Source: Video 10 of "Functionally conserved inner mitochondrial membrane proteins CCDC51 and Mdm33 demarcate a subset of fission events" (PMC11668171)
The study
The authors study CCDC51, a human inner mitochondrial membrane protein, and Mdm33, a yeast inner-membrane protein with a similar predicted structure. They deplete, overexpress and tag these proteins and test what they do in mitochondrial shape and dynamics.

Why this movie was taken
It is one of two example movies showing tagged CCDC51 together with Drp1, the dynamin-family GTPase that is recruited to the outer mitochondrial membrane and constricts and divides mitochondria. A live U2OS cell (human osteosarcoma line, 37°C) expresses GFP-CCDC51 (green), mCherry-Drp1 (magenta) and mito-TagBFP, a mitochondrial matrix marker (blue). For this type of analysis, cells with low GFP-CCDC51 and tubular mitochondria were chosen. Single-plane spinning disk confocal time-lapse, one merged panel, small cropped region. The printed clock runs from 0 to 97 s over 40 frames, about 2.5 s per frame (the methods state about 1 s intervals for this type of movie). Scale bar 2 µm.

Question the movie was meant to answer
Where are the CCDC51 and Drp1 signals relative to each other and to the mitochondria, and how do the signals and the mitochondria change over time?

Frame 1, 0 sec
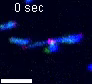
Mitochondria in this cell are tubules with two membranes, and dividing one means constricting and cutting both. Drp1 assembles from the cytosol onto the outer membrane and squeezes from outside, while CCDC51 sits in the inner membrane, where its role in shape and division is what the study is testing. The matrix marker shows whether the compartment inside narrows or breaks, so the three labels together can show whether CCDC51 gathers where Drp1 acts and whether division follows.

At the start, the central mitochondrion is uneven: a thick arm tapers toward a junction with a short stub, and a thin segment with weak matrix signal runs from there toward another rod. The brightest Drp1 focus sits at this junction, partly overlapping a CCDC51 spot, which makes it a candidate division site. Smaller Drp1 patches mark the thick arm's far tip, the tip of a neighbouring mitochondrion and a spot beside the rod; tip patches could be left from earlier divisions. CCDC51 is patchy along the tubules, and one focus lies beside the stub with little matrix signal, perhaps at a matrix-poor end. One frame cannot show whether the thin segment is a continuous, constricted tubule or partly out of focus, or whether the Drp1 is active; many Drp1 foci never lead to division.

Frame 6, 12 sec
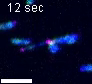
Drp1 stays assembled at the junction for the full 12 s without cutting it: the stub and thick arm remain joined there by matrix signal. CCDC51 remains at the same place, overlapping the Drp1 focus. By 10–12 s Drp1 sits more toward the thin segment and the overlap more toward the stub and arm, so the two proteins share a site but not an identical position. This persistence fits a stable constriction site, but does not show that CCDC51 recruits Drp1 or that division is imminent.

The thin segment now looks like a narrow tubule passing beside the rod rather than joining it. The Drp1 spot I placed beside the rod caps its free end, and this tip moves outward while the matrix signal nearer the junction weakens. The tubule is probably being pulled out, perhaps by a motor, though a focus change could also dim it.

The CCDC51 focus beside the stub flickers and is gone by 7 s; stub movement between channel exposures now explains it better than a matrix-poor end.

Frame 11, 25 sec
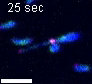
The Drp1 site at the junction holds for another 13 s at nearly full strength, and during this time the matrix on the thick-arm side of it thins. From about 20 s the matrix signal at the arm's base, a few tenths of a micron from the focus, is weaker than at 15–17 s and clearly below its level at the start, by more than bleaching explains, and a dark notch opens between arm and stub. This fits constriction of the arm's neck, though tilt out of the focal plane could look similar. The arm's widest part stays about 0.6 µm across, so there is no sign that matrix displaced from the neck is swelling it. Division is not shown, since matrix signal still reaches the focus.

The Drp1 and CCDC51 signals, offset at 12 s, largely coincide from 15 s, so that offset was probably partly movement between exposures. CCDC51 also collects along the arm's tapered base by 25 s, so it is not confined to the Drp1 focus.

The thin tubule stays connected to the junction as its Drp1-capped tip creeps slightly outward. Drp1 at other tips comes and goes without visible division, so its presence alone does not predict a cut.

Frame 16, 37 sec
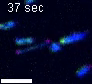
The mitochondrion divides at the long-lived Drp1 site: the thick arm comes away between 30 and 35 s. At 30 s its tapered base still reaches the focus where Drp1 and CCDC51 coincide. At 32 s matrix signal is already missing over about 0.25 µm between focus and arm, while CCDC51 still occupies that neck. By 35 s the space is clear and then widens as the arm moves off. The matrix may have left the neck before the membranes parted, but movement between exposures could produce the same one-frame picture. The sustained separation makes scission a better reading than the tilt I allowed for earlier.

Drp1 changes abruptly with the cut. The junction focus, steady for 30 s, loses more than half its signal within 5 s, too fast for bleaching, so much of the assembly probably leaves the membrane. At 32 s the remaining Drp1 stretches into two parts, the stronger on the tubule–stub side and a weaker one on the arm's new end, where only a little is detectable by 37 s. On purified membrane tubes Drp1 scaffolds can likewise stay whole or split at scission (PMC6286342). CCDC51 goes mostly with the arm and caps its new end. It was at the division site beforehand, but this does not show that it drives division.

By 37 s Drp1 sits at the thin tubule's inner end, shifted away from the stub. Whether stub and tubule are still joined is unclear.

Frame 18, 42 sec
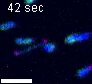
The separation is now clearly a completed division. By 42 s the daughters have moved apart in opposite directions, leaving a gap of roughly half a micron with no matrix signal, so a remaining tether is unlikely. The arm's tapered end has become blunt, as expected once the pull at the neck is gone and the membranes relax.

CCDC51 does not stay as a compact cap there. The focus of 37 s is broader and weaker by 40 s, and by 42 s it spreads over the arm's rounded end with a small bright patch further in. It may be diffusing through the inner membrane or leaving an assembly no longer needed after the cut, though movement between exposures could have exaggerated the cap.

The stub draws in toward the thin tubule while Drp1 persists between them, and all three shift the same way. This favours stub and tubule still being connected, with Drp1 at their junction, but no continuous matrix bridge is resolved.

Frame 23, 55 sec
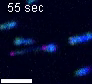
Tubule and stub now straighten into one line with Drp1 between them, which strengthens the case that they are still one mitochondrion under tension. Until 47 s Drp1 sits to one side of the stub. From 50 s it swings into line as the stub shifts, and by 55 s it is a compact focus where the thin tubule meets the stub. The matrix signal beside the focus then matches that of the rest of the thin tubule, which fits continuity, although blur from the stub adds to it. The tubule's Drp1-capped tip moves about 0.3 µm outward, consistent with pulling. This could be a second constriction site, but no cut is visible. Little CCDC51 coincides with this focus, unlike before the first division.

On the arm, CCDC51 becomes more even along the tubule, supporting dispersal after scission. Drp1 strengthens at the arm's new end, clearest at 47–52 s and then about as bright as the focus beside the stub, so both sides of the first cut now carry it. It may be a remnant of the split assembly or new recruitment to the fresh tip. Faint Drp1 also appears on the stub's arm-facing side from 52 s.

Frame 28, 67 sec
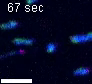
The mitochondrion divides a second time, at the Drp1 focus between stub and thin tubule, which argues strongly that the two were still connected. At 57 s Drp1 and faint matrix still bridge them; by 60 s a gap without matrix signal has opened, and it keeps widening. Drp1 leaves on the tubule's new end and keeps most of its signal to 67 s, so scission does not require its immediate disassembly.

The tubule's tip had only been creeping, but now both ends move off together at about 0.15 µm/s, with the length unchanged until the leading tip leaves view after 62 s. Steady movement fits transport, probably by a motor, better than elastic recoil. The stub had apparently been anchoring it, and stays almost in place as a small rounded fragment. Its far end was already free, so both cuts fell at the junction it shared with arm and tubule.

CCDC51 was not clearly enriched at this Drp1 focus beforehand, at roughly a third or less of its level at the first site, so visible accumulation does not precede every cut, though low levels could be missed. It shows on the stub's cut-facing side at 62–65 s, then shifts, possibly because the stub moves between exposures. The faint Drp1 on the stub's other side mostly fades.

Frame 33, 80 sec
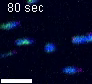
The second division is now winding down: Drp1 dims on the thin tubule's new end, while no mitochondrion in view is cut. The focus stays bright until about 70 s, then loses roughly two thirds of its signal by 80 s, about 20 s after scission. Drp1 over the whole field falls far less, so bleaching is too small an explanation; disassembly into the cytosol fits, although focus drift could contribute. The tubule's run ends near 72 s, and its new end slips back about 0.2 µm by 75 s before creeping out again. The motor may have paused or met resistance. The stub stays round and nearly in place, without a lasting Drp1 focus.

The separate mitochondrion beyond the arm moves about 0.7 µm, fastest after 75 s, with Drp1 at its trailing end. At 80 s this Drp1 lies beyond the matrix, more likely from movement between exposures than a new constriction.

CCDC51 brightens midway along the neighbouring rod only at 80 s, without a matching Drp1 focus. One frame cannot establish clustering, or a future division site.

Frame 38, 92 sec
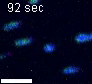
No further division or fusion is seen, and the fragments from the two cuts remain separate. The arm's new end draws another 0.2 µm or so away from the stub, which stays round and almost in place. The thin tubule keeps leaving slowly, its end covering only about 0.3 µm in 12 s, so the earlier fast run has not resumed.

Only a faint Drp1 remnant is left on that tubule's new end at 92 s, about a quarter of its level just after scission and hardly above the tubule's own weak signal. Most of the assembly has therefore gone within 30 s or so, and what is left may no longer be constricting anything. Drp1 on the arm's new end is still detectable until 87 s, more than 50 s after the first cut, and is nearly lost by 90–92 s, so residual Drp1 lingers for different times on the two.

The mitochondrion that moved quickly before 80 s has nearly stopped. Its Drp1 alternates between overlapping the matrix tip and lying just beyond it, supporting mismatch between exposures, then is much weaker at 92 s.

CCDC51's bright patch on the rod disperses within a few seconds, and the rod stays intact. Brief patches on the arm and stub also come and go, so transient CCDC51 enrichment alone does not predict division.

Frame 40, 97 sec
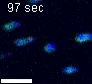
The two divisions hold to the end of the movie: arm, stub and thin tubule remain separate, about 60 s after the first cut and 35 s after the second, with no refusion or new cut. The tubule's outward drift has stalled, its new end lying at 97 s where it was at 92 s. A weak trace of Drp1 still marks that end, so the assembly is mostly gone but perhaps not completely removed.

The neighbouring rod looks narrower near its stub-facing tip at 97 s, with CCDC51 and Drp1 close together there. This resembles the arrangement before the first cut, but it appears in only one frame and is far weaker, so it could be an early constriction, tip Drp1 or movement between exposures.

CCDC51 remains distributed along most mitochondria, with shifting patches. Overall, it overlapped Drp1 at the first division site before scission but was not clearly enriched at the second. Both cuts occurred at Drp1 foci; whether CCDC51 contributes cannot be settled by colocalisation.

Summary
Drp1 assembles on the outer mitochondrial membrane and constricts it, while CCDC51 sits in the inner membrane and the matrix marker shows whether the compartment stays continuous. At 0 s, a thick arm, a short stub and a thin, matrix-poor tubule met at a bright Drp1 focus that partly overlapped CCDC51. Drp1 held this site for about 30 s, and the matrix at the arm's base thinned by 25 s. The arm separated between 30 and 35 s. The focus lost more than half its Drp1 within those 5 s and split, mostly toward stub and tubule with a weaker part on the arm, while CCDC51 briefly capped the arm's new end before spreading. Drp1 stayed between stub and tubule, which straightened into one line by 55 s and separated between 57 and 60 s. The tubule then moved away, probably by motor transport, and the stub remained as a small round fragment. Drp1 stayed bright on the tubule's new end to about 70 s, then fell to a faint trace by 80–97 s. The three products stayed apart, and no fusion was seen. Several other Drp1-marked tips showed no division.

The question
The movie answers this partly. CCDC51 lies along most mitochondria in shifting patches, while Drp1 forms foci at junctions and tips. They overlap at the first division site from 0 s, most closely from 15 to 30 s. At 32 s matrix is missing from the neck, where CCDC51 sits beside and partly over the splitting Drp1; by 35 s the arm has separated. At the second site (50–60 s), Drp1 is clear but CCDC51 is not obviously enriched. Both cuts occur at Drp1 foci. CCDC51 patches without division, such as on the rod at 80 s, show that enrichment alone does not predict a cut. Two events, one focal plane and movement between exposures leave CCDC51's contribution to division unresolved.

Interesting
1. One Drp1 assembly may have served both cuts. A reduced focus stayed near the junction after the first division and the second followed about 25 s later. Reuse of this remnant is plausible, but replacement by new Drp1 is equally possible. Photoconvertible Drp1, converted before the first cut, would distinguish them.

2. The thin tubule carries Drp1 at its leading tip, creeps outward while attached and runs at about 0.15 µm/s once released, for roughly 12 s. A motor may pull it and add tension that helps scission. The motion is clear, the cause is a guess. Imaging microtubules while inhibiting or depleting kinesin would test it, as would laser-cutting the tubule.

3. The two cuts at one junction leave a small round fragment that stays separate for over 35 s. It could be a piece destined for degradation or an ordinary fragment that later refuses. I am confident it forms, but not of its fate. Longer imaging with mtDNA, membrane-potential and autophagy markers would show what it contains and where it goes.

